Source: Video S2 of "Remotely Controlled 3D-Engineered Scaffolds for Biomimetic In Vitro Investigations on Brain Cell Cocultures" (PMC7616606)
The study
The authors print microscaffolds by two-photon polymerization from a photoresist doped with superparamagnetic iron oxide nanoparticles, grow brain tumour and healthy brain cells on them, and test their use for building 3D cocultures.

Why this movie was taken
It belongs to the remote control tests, done on empty and on cell-populated scaffolds. Here a spheroid of U87-MG human glioblastoma cells (about 200 µm across in the methods) grown inside one hexagonal cage-like scaffold, detached from its glass, is filmed by time-lapse fluorescence microscopy. Per the methods, the dish holds DPBS and an operator places and moves a block permanent magnet (NdFeB) about 20 mm away. Cells are stained for F-actin (TRITC-phalloidin, expected red) and nuclei (Hoechst, expected blue); the photoresist is itself autofluorescent, in a channel not stated. The colour assignment is inferred from the stains. Single panel; the magnet is not labelled in the frames. No clock or scale bar is visible; frame interval not given; some frames are repeats.

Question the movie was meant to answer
How does a cell-populated scaffold behave when an external magnet is applied?

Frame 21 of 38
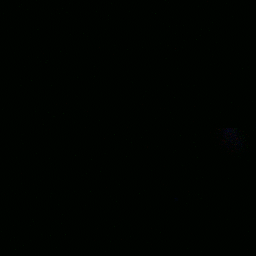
The system is a tumour-like tissue carried inside a magnetic cage. U87-MG glioblastoma cells adhere to one another and to the scaffold, forming a spheroid bound together by cell contacts and actin-rich cortices. The cells have no motor role here: phalloidin does not cross intact membranes and normally requires fixed, permeabilized cells [PMC13504987], so they are probably dead cargo, with F-actin and nuclear DNA reporting only where the tissue is. The iron oxide nanoparticles locked in the cage polymer do the pulling. Being superparamagnetic, they magnetize only while a field is present, and the field gradient then draws them toward the magnet against fluid drag and any friction with the dish. The test is whether the detached cage moves with its spheroid still held inside, as a cell-loaded building block would need to.

At this point the construct is in rapid transit: over the last two frame steps it has crossed most of the field from the opposite side, by about three spheroid widths per step, and it now appears only as a faint, speckled patch. Nuclear, F-actin and a third signal are intermixed. The third is probably photoresist autofluorescence, because empty cages in the same study glow almost only there. The dimness probably reflects fast movement during image capture, as empty cages also dim when moving fast, though lift out of focus could add to it. The straight edge is an image-formation artefact, not the spheroid's shape. The speed fits a strong pull or dragged fluid, and the frame cannot tell which.

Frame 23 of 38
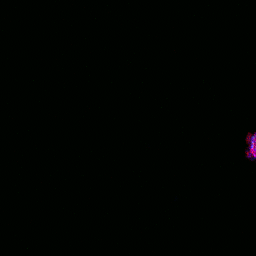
The construct has moved as one body, probably pulled by the magnetized nanoparticles in its cage. It shifted by most of a spheroid width toward the near side, so its leading part is now out of view. A small nuclear-stained speck elsewhere stayed in place, which argues against a stage shift, unless it is dirt in the optics. Most of the travel came first, and then the construct nearly stalled while its lower lobe brightened, as if it were tilting or settling. Drag stops a body this small almost at once when the force drops, so the magnet may have been repositioned, or friction with the dish may be holding it.

The jump in F-actin and nuclear signal is too fast for cell biology. It came as the construct slowed, so it probably means the tissue now stays in place long enough to be captured sharply, perhaps also nearer the focal plane. The balance of nuclear to F-actin signal changed far less than the brightness. Actin-rich cells line the visible margin. The bluer core behind them also carries the photoresist-like signal, so it is probably tissue packed around cage struts and not simply a zone richer in nuclei.

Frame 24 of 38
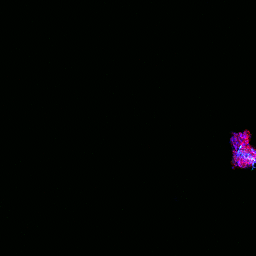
The construct has reversed and come back into view, with its tissue still aboard. Its exposed edge moved inward by roughly half its visible width in a single frame step, while the faint nuclear-stained speck stayed put, so a stage shift remains unlikely. A superparamagnetic cage is drawn up a field gradient and not pushed away, so the operator has probably moved the magnet, although fluid flow or a roll about a contact point could also contribute.

Most of the body is now in view: two lobes with a deep notch on the flank that had been hidden. Much of the new outline is therefore simply newly exposed tissue, though the cage may also have turned or tilted, because the returning margin does not match the earlier one well by sliding alone. The photoresist-like signal fills the lower lobe and is nearly absent from the upper one, so the cage probably sits in the lower lobe while the upper lobe is mostly tissue. A thin, straight streak at the neck and a branched projection at the lower margin share that signal and are probably cage struts. F-actin and nuclear signals intermingle across both lobes and the neck, so the cells still hold together as a tissue.

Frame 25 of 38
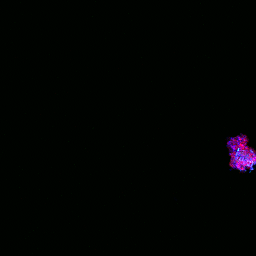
The cell-loaded cage is still creeping back into view, but far more slowly than in the step before. It advanced by only about a tenth of its height, obliquely, and turned a few degrees as it went: the strut-like streak now stands more upright, and the upper lobe swung slightly further than the lower one. An off-centre pull on the nanoparticle-loaded cage, or a contact point dragging on the dish, could produce such a slide with rotation. A residual drift in the fluid would look similar.

The streak, the notch and the lower projection kept roughly the same arrangement, so the construct moves nearly as a rigid body. Strut-like signal is concentrated in the lower lobe, where faint parallel lines may be printed cage detail or a scanning artefact. The upper lobe still has almost none of it and shows F-actin and nuclei, so it is probably tissue bulging beyond the cage. If so, the cage tows it without visible tearing, held by cell-cell contacts and matrix, which fixation has probably stiffened further.

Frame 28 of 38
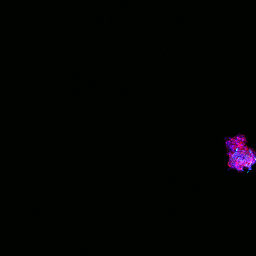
The magnetic cage keeps carrying its spheroid in the same direction, but only slowly: the whole construct moved less than a tenth of its visible width over three frame steps, without reversing, and the last step was the smallest. Even in watery buffer, drag leaves a body this small with almost no momentum to coast on, so sustained creep implies a weak continuing push or pull. That is probably a small magnetic force partly offset by dish friction, though slow fluid flow is still possible.

Both lobes advanced by similar amounts, so the earlier in-plane turning has mostly ceased. The upper strut-like streak shortened and the lower projection now looks detached, which probably reflects a slight tilt or focus change, not breakage. The parallel lines gave way to a less regular texture, so they are weak evidence for cage detail. A strut-like line on the far flank is clearer and may mark the cage's other side. The tissue lobe still rides along without visible tearing or cell loss.

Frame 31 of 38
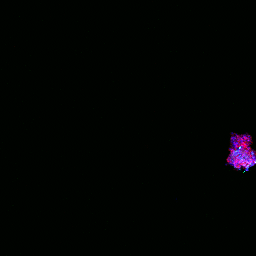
The cage has stopped creeping and is now turning almost in place, carrying its tissue around with it. After a near-pause at the start, it rotated by roughly 15 degrees: the upper tissue lobe swung toward the near edge while the lower margin swung the other way. The faint nuclear-stained speck stayed put. The centre of rotation lies inside the lower, strut-rich lobe, so the cage is probably the driven part or the part touching the dish. A moved magnet can twist a superparamagnetic body of uneven shape toward the new field direction; a sideways pull against a friction point, or fluid shear, would look similar.

Turning had only paused at frame 28, and it resumed opposite to the sense seen at frame 25. The lower projection turned with the streak and kept nearly the same distance from it, supporting an attached strut over loose debris. F-actin and nuclear signals remain continuous across the neck, so the tissue lobe followed without visible tearing.

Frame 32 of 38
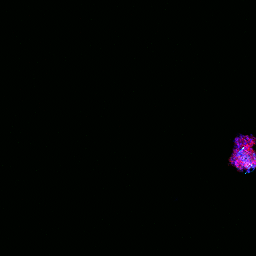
The cage has begun to slide back out of view, the reverse of its slow creep through frame 28, with the spheroid still aboard. Both lobes moved toward the near edge, by roughly a tenth of the visible width, while the faint nuclear-stained speck held its place. The upper tissue lobe moved further than the lower, so the turn seen at frame 31 continued by only a few degrees in the same sense. The nanoparticles probably feel a pull toward a newly placed magnet, with the cage first swivelling and then sliding as dish friction gives way. Fluid flow could do the same.

The upper streak lengthened again, and the lower projection now joins the lower lobe beside a curved strut-like line around a dark gap, perhaps an open cage window. That return supports tilt or focus, not breakage, as the cause of its apparent detachment. The tissue neck remains continuous, without visible cell loss, although part of the upper lobe is now out of view.

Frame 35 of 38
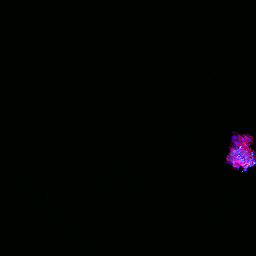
The cage has reversed again, carrying its spheroid back into view, so the slide seen at frame 32 was brief. The body crept obliquely by roughly a tenth of its visible width over two frame steps, then nearly stalled, while the nuclear-stained speck stayed put. A body dominated by drag moves only while something drives it, so the reversal probably means the magnet was moved again. Fluid set swirling by the operator could also produce such back-and-forth motion.

The cage turned little in plane and kept the orientation it had gained through frames 31 and 32, so the return undid the slide but not the turn. The lower projection separated again, as at frame 28, but only after the inward creep was half done, and the streak's apparent length varied by amounts close to the resolution limit. A slight rock on a contact with the dish could explain this, as could a focus change. The curved outline around the dark gap has been lost, weakening its reading as a cage window.

The far side of the upper tissue lobe is back in view, with F-actin and nuclei still continuous across the neck and no visible shedding.

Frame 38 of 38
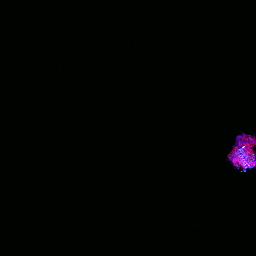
The cage sat still for most of this interval, then swivelled in the last step and took its spheroid with it. The upper tissue lobe swung toward the near edge while the lower projection shifted slightly the other way, a turn of roughly 10 degrees about a point low in the strut-rich lobe. This repeats the sense seen at frame 31, with a pivot that is again in that lobe but somewhat lower. Since frame 28 the turns have added up to about 30 degrees in one sense with little net travel, so the cage has been swivelling stepwise about its own scaffold region and not just rocking back and forth. It probably means the cage is held there by contact with the dish and turned by an off-centre magnetic pull or torque. Pause then sudden turn fits a moved magnet or friction giving way, though stirred fluid remains possible.

The upper streak turned with the body, and the lower projection kept its distance from it, as expected of struts fixed to one cage. F-actin and nuclei remain continuous across the neck with no visible shedding. The movie thus supports a cage that carries its tissue intact, but cannot itself prove that the magnet drives each move.

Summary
Superparamagnetic nanoparticles fixed in the cage polymer magnetize in a field and are drawn up its gradient. The U87-MG cells, probably fixed and dead, ride as cargo, held by contacts with one another and with the scaffold. No clock is shown, so times are frame numbers. At frame 21 the construct was a faint patch in rapid transit, after crossing most of the field at about three spheroid widths per frame step. By frame 23 it had shifted most of another spheroid width, partly out of view, and its F-actin and nuclear signals had risen sharply as it slowed. It reversed at frame 24 and crept back, ever more slowly, through frame 28. It turned about 15 degrees by frame 31, slid outward at frame 32, crept back by frame 35, paused, then swivelled about 10 degrees at frame 38. The slides after frame 28 nearly cancelled, but the turns added up to about 30 degrees in one sense, so the construct mainly swivelled stepwise near one place. Once the construct was back in view, the two tissue lobes stayed joined by a neck of steady width, with no visible shedding.

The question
The movie answers this partly. The cell-populated scaffold moves and turns as nearly one body, in bursts separated by creep or pauses, and keeps its visible tissue (frames 24, 28, 32 and 38). The nuclear-stained speck that stayed put argues against stage movement, unless it is dirt in the optics. The fast transit, the reversals (frames 24, 32 and 35) and the swivels (frames 31 and 38) fit a hand-moved magnet pulling against dish friction. Companion movies of scaffolds without visible cell stain show similar behaviour: one cage sweeps across the field while another barely moves, and a shuttle-shaped scaffold turns in bursts followed by slow creep. Such motion therefore does not need cells. However, no frame shows the magnet or a marked field-off period, and fluid flow could produce similar motion. The movie shows mobility with cargo retained, but neither proves magnetic causation nor shows steering to a chosen target.

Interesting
First, the tissue has two lobes, and the photoresist-like signal is several times stronger in the lower one and nearly absent from the upper. Cages without visible cell stain glow almost only in that channel, so the upper lobe is probably spheroid that outgrew the cage. I am fairly confident, though this is one optical view and the stains may overlap. A confocal stack separating photoresist autofluorescence from Hoechst would test it.

Second, the neck stayed continuous while the upper lobe swung (frames 31 and 38). Cell-cell adhesion and matrix may be strong enough to tow tissue beyond the cage, but I am unsure, because fixation would crosslink it. Repeating the test with live, dye-loaded spheroids, with and without cadherin or integrin blocking, and counting shed cells, would test this.

Third, both swivels pivoted in the strut-rich lobe and went the same way. Its base may stick to the dish through a strut or adherent tissue, which could hinder assembly of cocultures. Alternatively, the cage may be aligning stepwise with a moved field, since the pivot lies where the magnetic material probably is. Confidence is low to moderate. Comparing empty and populated cages on non-adhesive and plain glass, with recorded magnet position and non-magnetic controls, would separate these.

